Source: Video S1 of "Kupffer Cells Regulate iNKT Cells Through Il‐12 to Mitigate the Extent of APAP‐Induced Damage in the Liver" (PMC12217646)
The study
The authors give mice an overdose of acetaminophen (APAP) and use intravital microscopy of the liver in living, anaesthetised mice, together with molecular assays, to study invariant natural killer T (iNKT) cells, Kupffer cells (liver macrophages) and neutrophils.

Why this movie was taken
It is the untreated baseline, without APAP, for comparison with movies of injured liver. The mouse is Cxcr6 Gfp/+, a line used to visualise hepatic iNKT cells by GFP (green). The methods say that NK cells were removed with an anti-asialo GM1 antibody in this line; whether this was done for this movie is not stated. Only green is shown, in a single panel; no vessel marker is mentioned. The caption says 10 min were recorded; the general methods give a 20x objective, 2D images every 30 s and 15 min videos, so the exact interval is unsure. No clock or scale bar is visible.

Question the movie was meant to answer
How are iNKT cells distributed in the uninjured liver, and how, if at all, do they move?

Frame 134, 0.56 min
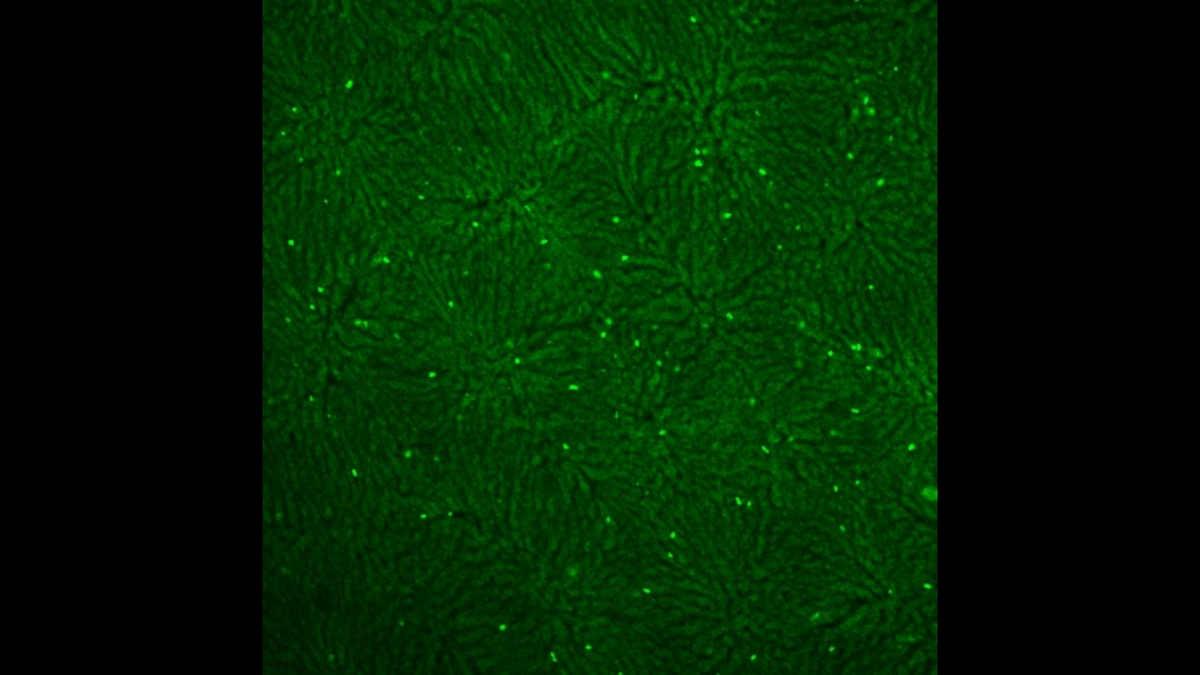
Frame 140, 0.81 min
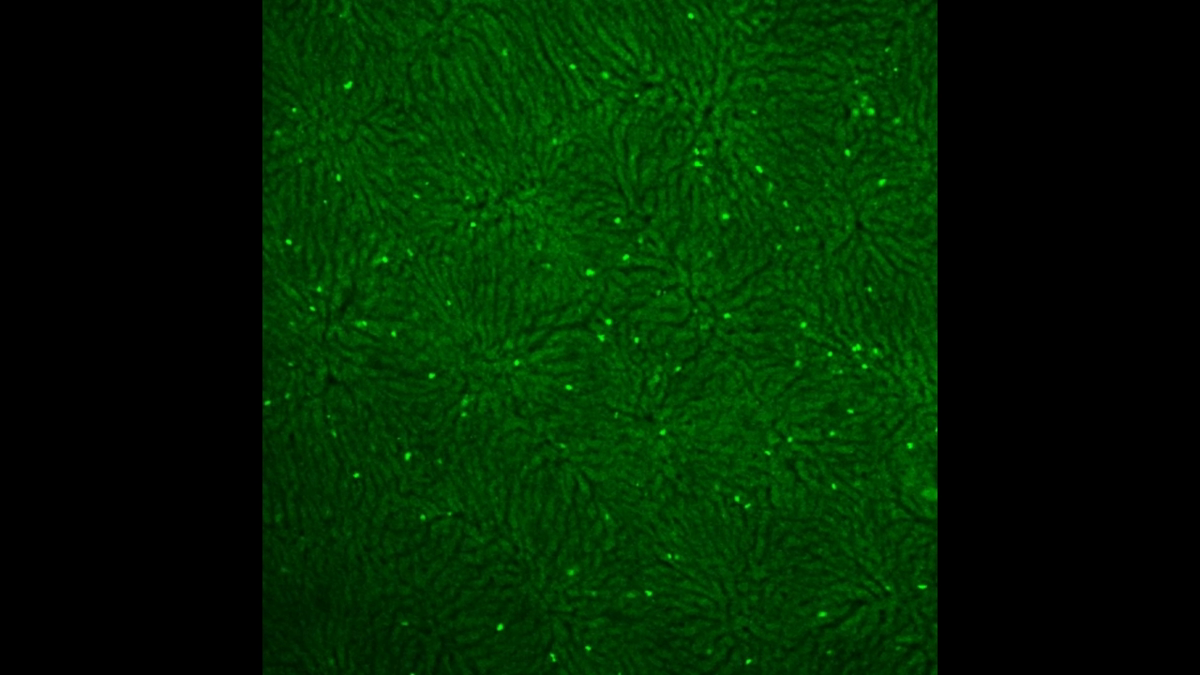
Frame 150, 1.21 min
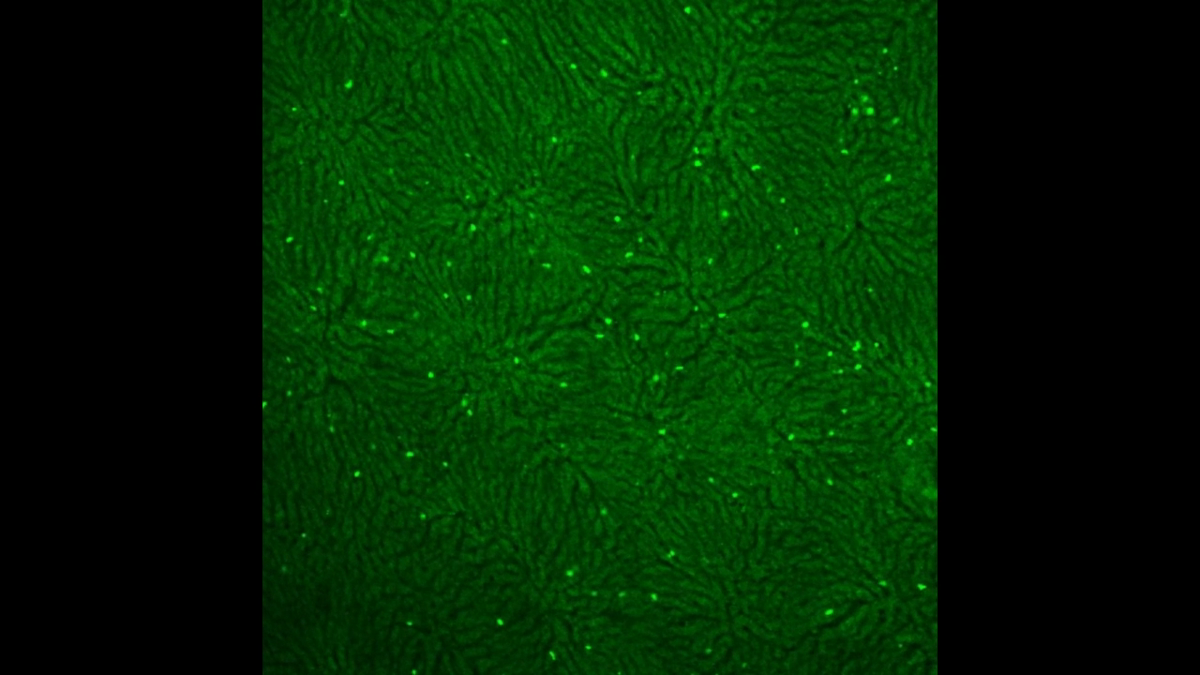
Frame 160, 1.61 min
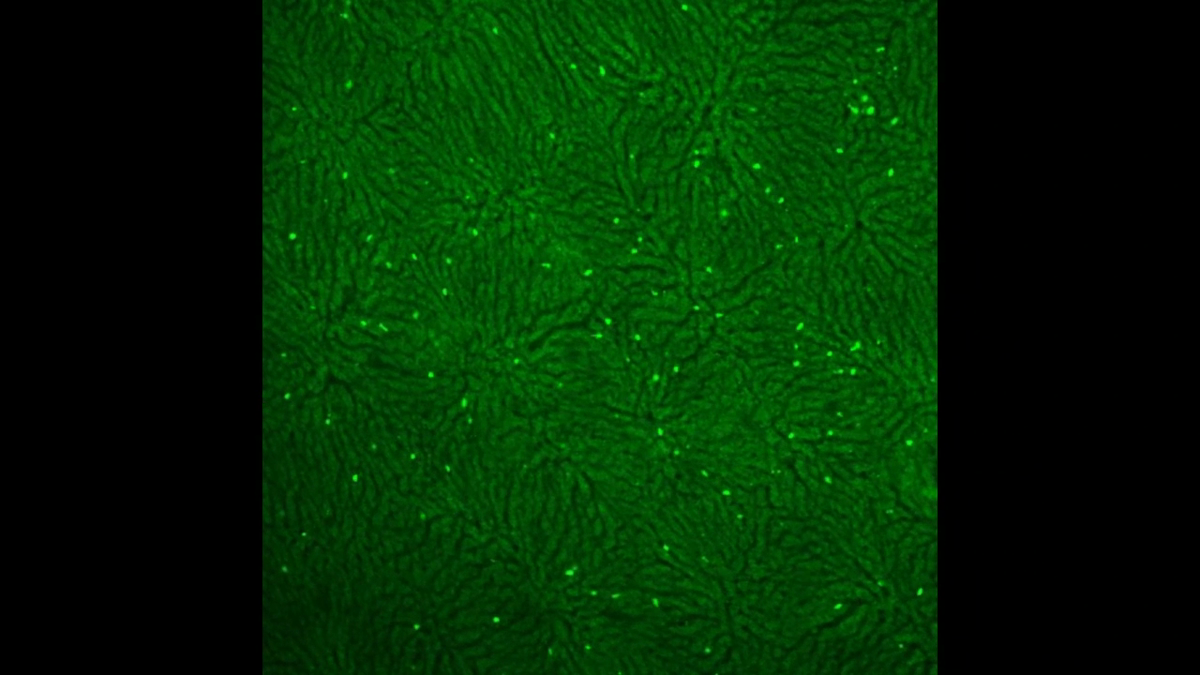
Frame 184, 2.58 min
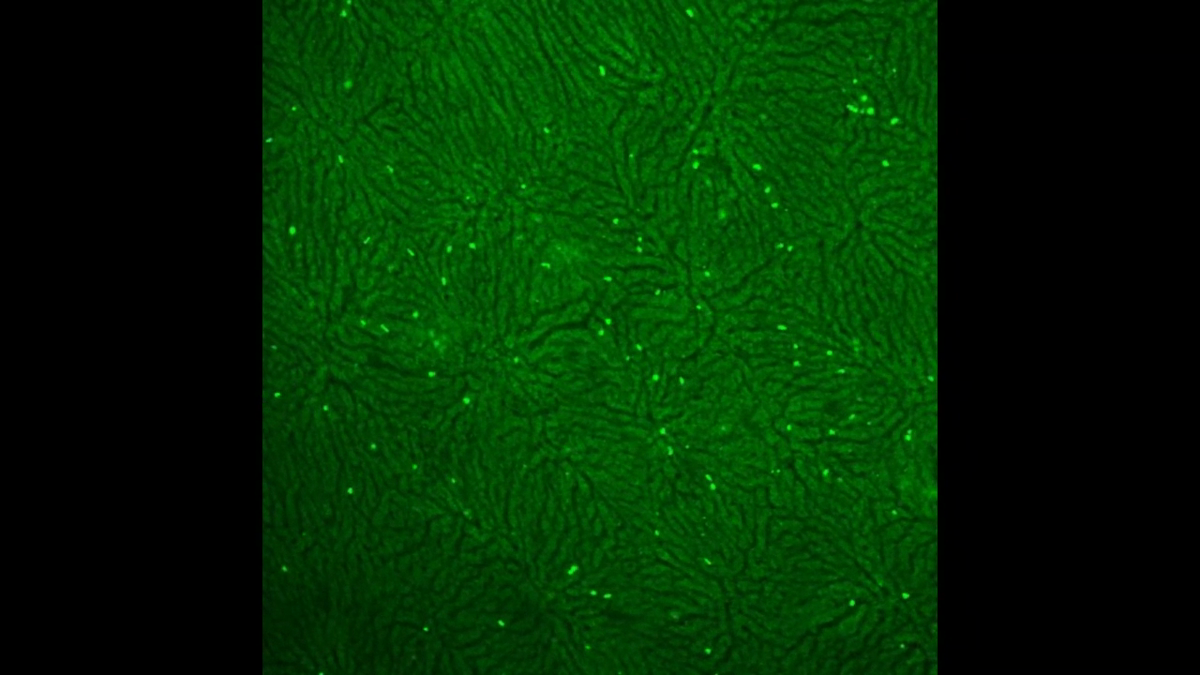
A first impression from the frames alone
One lymphocyte reverses, crawls for minutes into a presumed central venule, then vanishes at the rim. Linking the sheets, one bright cell edges away from the central venule until about 1.1 min and nearly stops. It then crawls back toward the venule along a curved path over more than ten cell lengths and reaches the rim near 8.0-8.3 min. By 8.55 min it is gone, while a dimmer neighbour a few cell lengths away remains. The notes describe only pieces of this track and an isolated loss. Iso-depth sinking is possible, especially as a hazy patch develops beside this rim. A guess is that patrol can end in exit into venous blood, one route by which sinusoidal T cells could leave the liver. The turn before the run also suggests that heading is chosen by the cell rather than imposed by blood.

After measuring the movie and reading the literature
Patrolling liver cell fades away where vessels meet
In a healthy mouse liver one immune cell turned round, crawled to a point where small vessels converge and faded out over about half a minute (if the movie lasts 10 min); it most likely slid below the imaged plane, and whether it then left in the blood cannot be told.

What cannot be tested comes first: this is one untreated movie in one plane, without a vessel or flow marker, so a cell sinking out of focus and a cell entering the vein cannot be told apart.

The observation itself is right. One GFP-bright lymphocyte moves away from a point where dark sinusoids converge, stalls at about 1.1-1.3 min, turns and crawls back. It is linked in 106 successive distinct images with no gap and no step above 4.2 px; the return is 124 px long and 100 px net, about 18 spot widths.

The ending is gradual. The cell dims and broadens, sharpens again, then falls from 133 to 69, 57, 31 and 23 while staying within about 2 px. A mid-plate cell does the same, 132 to 26 with width 5.3 to 8.7 px, and stays as a blur. Across the field, 31 of 42 ends far from confluences fade over several images, against 4 of 5 close to them, so the fade is not peculiar to venules. Nearby cells remain bright, but the tissue drifted and lost fine contrast in the same interval. The haze was rising beforehand. Sinking out of plane is the simplest account.

The check that could have closed the case did not. Within 20 px of hand-marked confluences lie 6 of 73 track ends and 0 of 53 starts. All six ends are real disappearances, five gradual, three around this one confluence. Against each track's own positions the expected number is 1.6 (p < 0.001), against random centres 2.4 (p = 0.044), and ends differ from starts (p = 0.039). But pooled positions give p = 0.07, a 30 px radius gives p = 0.035 to 0.36 depending on the test, and without this confluence only 3 ends remain (p = 0.04). Confluences are also where vessels turn in depth, although a pure focus effect should produce starts there too. One-way loss at venules is therefore possible, not shown.

In Video S2, with CD31, a cell dims at a confluence and returns. This shows that fading need not be departure, but the liver was injured and part of the dip goes with a field-wide dip.

The source paper reports random patrol and plots direction-less tracks in Fig 2C; I found nothing on turning or loss at venules. Random, flow-independent crawling is established, and detachment in collecting venules is described after LFA-1/ICAM-1 blockade. What is left as new is a tentative excess of fading ends at confluences in one movie. The tracked behaviour is ordinary; where the cell went is unknown.

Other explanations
1. Cell crawls into the venule and leaves in blood. For: ends within 20 px of confluences 6 of 73, per-track null mean 1.6 (p < 0.001), random-centre null mean 2.4 (p = 0.044), starts 0 of 53 (Fisher p = 0.039); 3 of the 6 are around this confluence. Against: pooled-position test p = 0.07, 30 px test p = 0.14; at 30 px 8 of 73 v 3 of 53 starts, p = 0.35; leaving out this confluence 3 of 73 v 1.3, p = 0.04, and 30 px p = 0.21; random-centre test for absence of starts p = 0.19; centres hand-marked, one tuned after seeing this cell; radius not preset. 5 of 6 fade slowly, not swept off, though slow sinking before detachment fits. 0.18.
2. Drift or whole-field focus change alone. For: drift and falling contrast in the same interval. Against: neighbours stay bright. 0.05.
3. Mislinked cells: no gaps, max step 4.2 px. 0.01.
4. Bleaching or death: neighbours keep their signal, no fragments seen. 0.01.
5. Heading set by flow: the reversal argues against passive carriage; flow not imaged here. Random, flow-independent crawling is already published.

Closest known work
Nearest opened: PMC4438604 (review): iNKT cells crawl in sinusoids without directional bias, about 10 um/min, random and independent of blood flow; LFA-1/ICAM-1 blocking antibodies leave sinusoid crawling intact but make cells detach in collecting venules, and blockade raises iNKT cells in blood. Same: flow-independent patrol, and venules as the place of loss. Differs: detachment there followed antibody; here no such treatment and detachment not seen. Left as new: only a tentative excess of fading track ends at confluences in one untreated movie.
PMC7527534 (review, opened): same patrol, LFA-1/ICAM-1 retention, U-turns at a burn border; no baseline exit at venules in the passages read.
PMC1073691 (Geissmann 2005): could not be opened; cited only through the reviews.

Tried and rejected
First census script returned nothing, replaced by a check. Automatic linking gave 1186 fragments, 177 usable; 16 of 73 ends are still bright and include link losses, so counts are indicative; the six near ends were checked by eye, the other 67 and the 53 starts were not. Earlier suspicion that some of the six were link losses: rejected by a check. Earlier claim that S2 cleanly proves reversible optical loss: weakened by a check. Abrupt loss of the target: rejected. Whole-field defocus alone: rejected. Haze as consequence of the loss: rejected. Absolute speed not claimed: no scale bar here, clock uncertain.

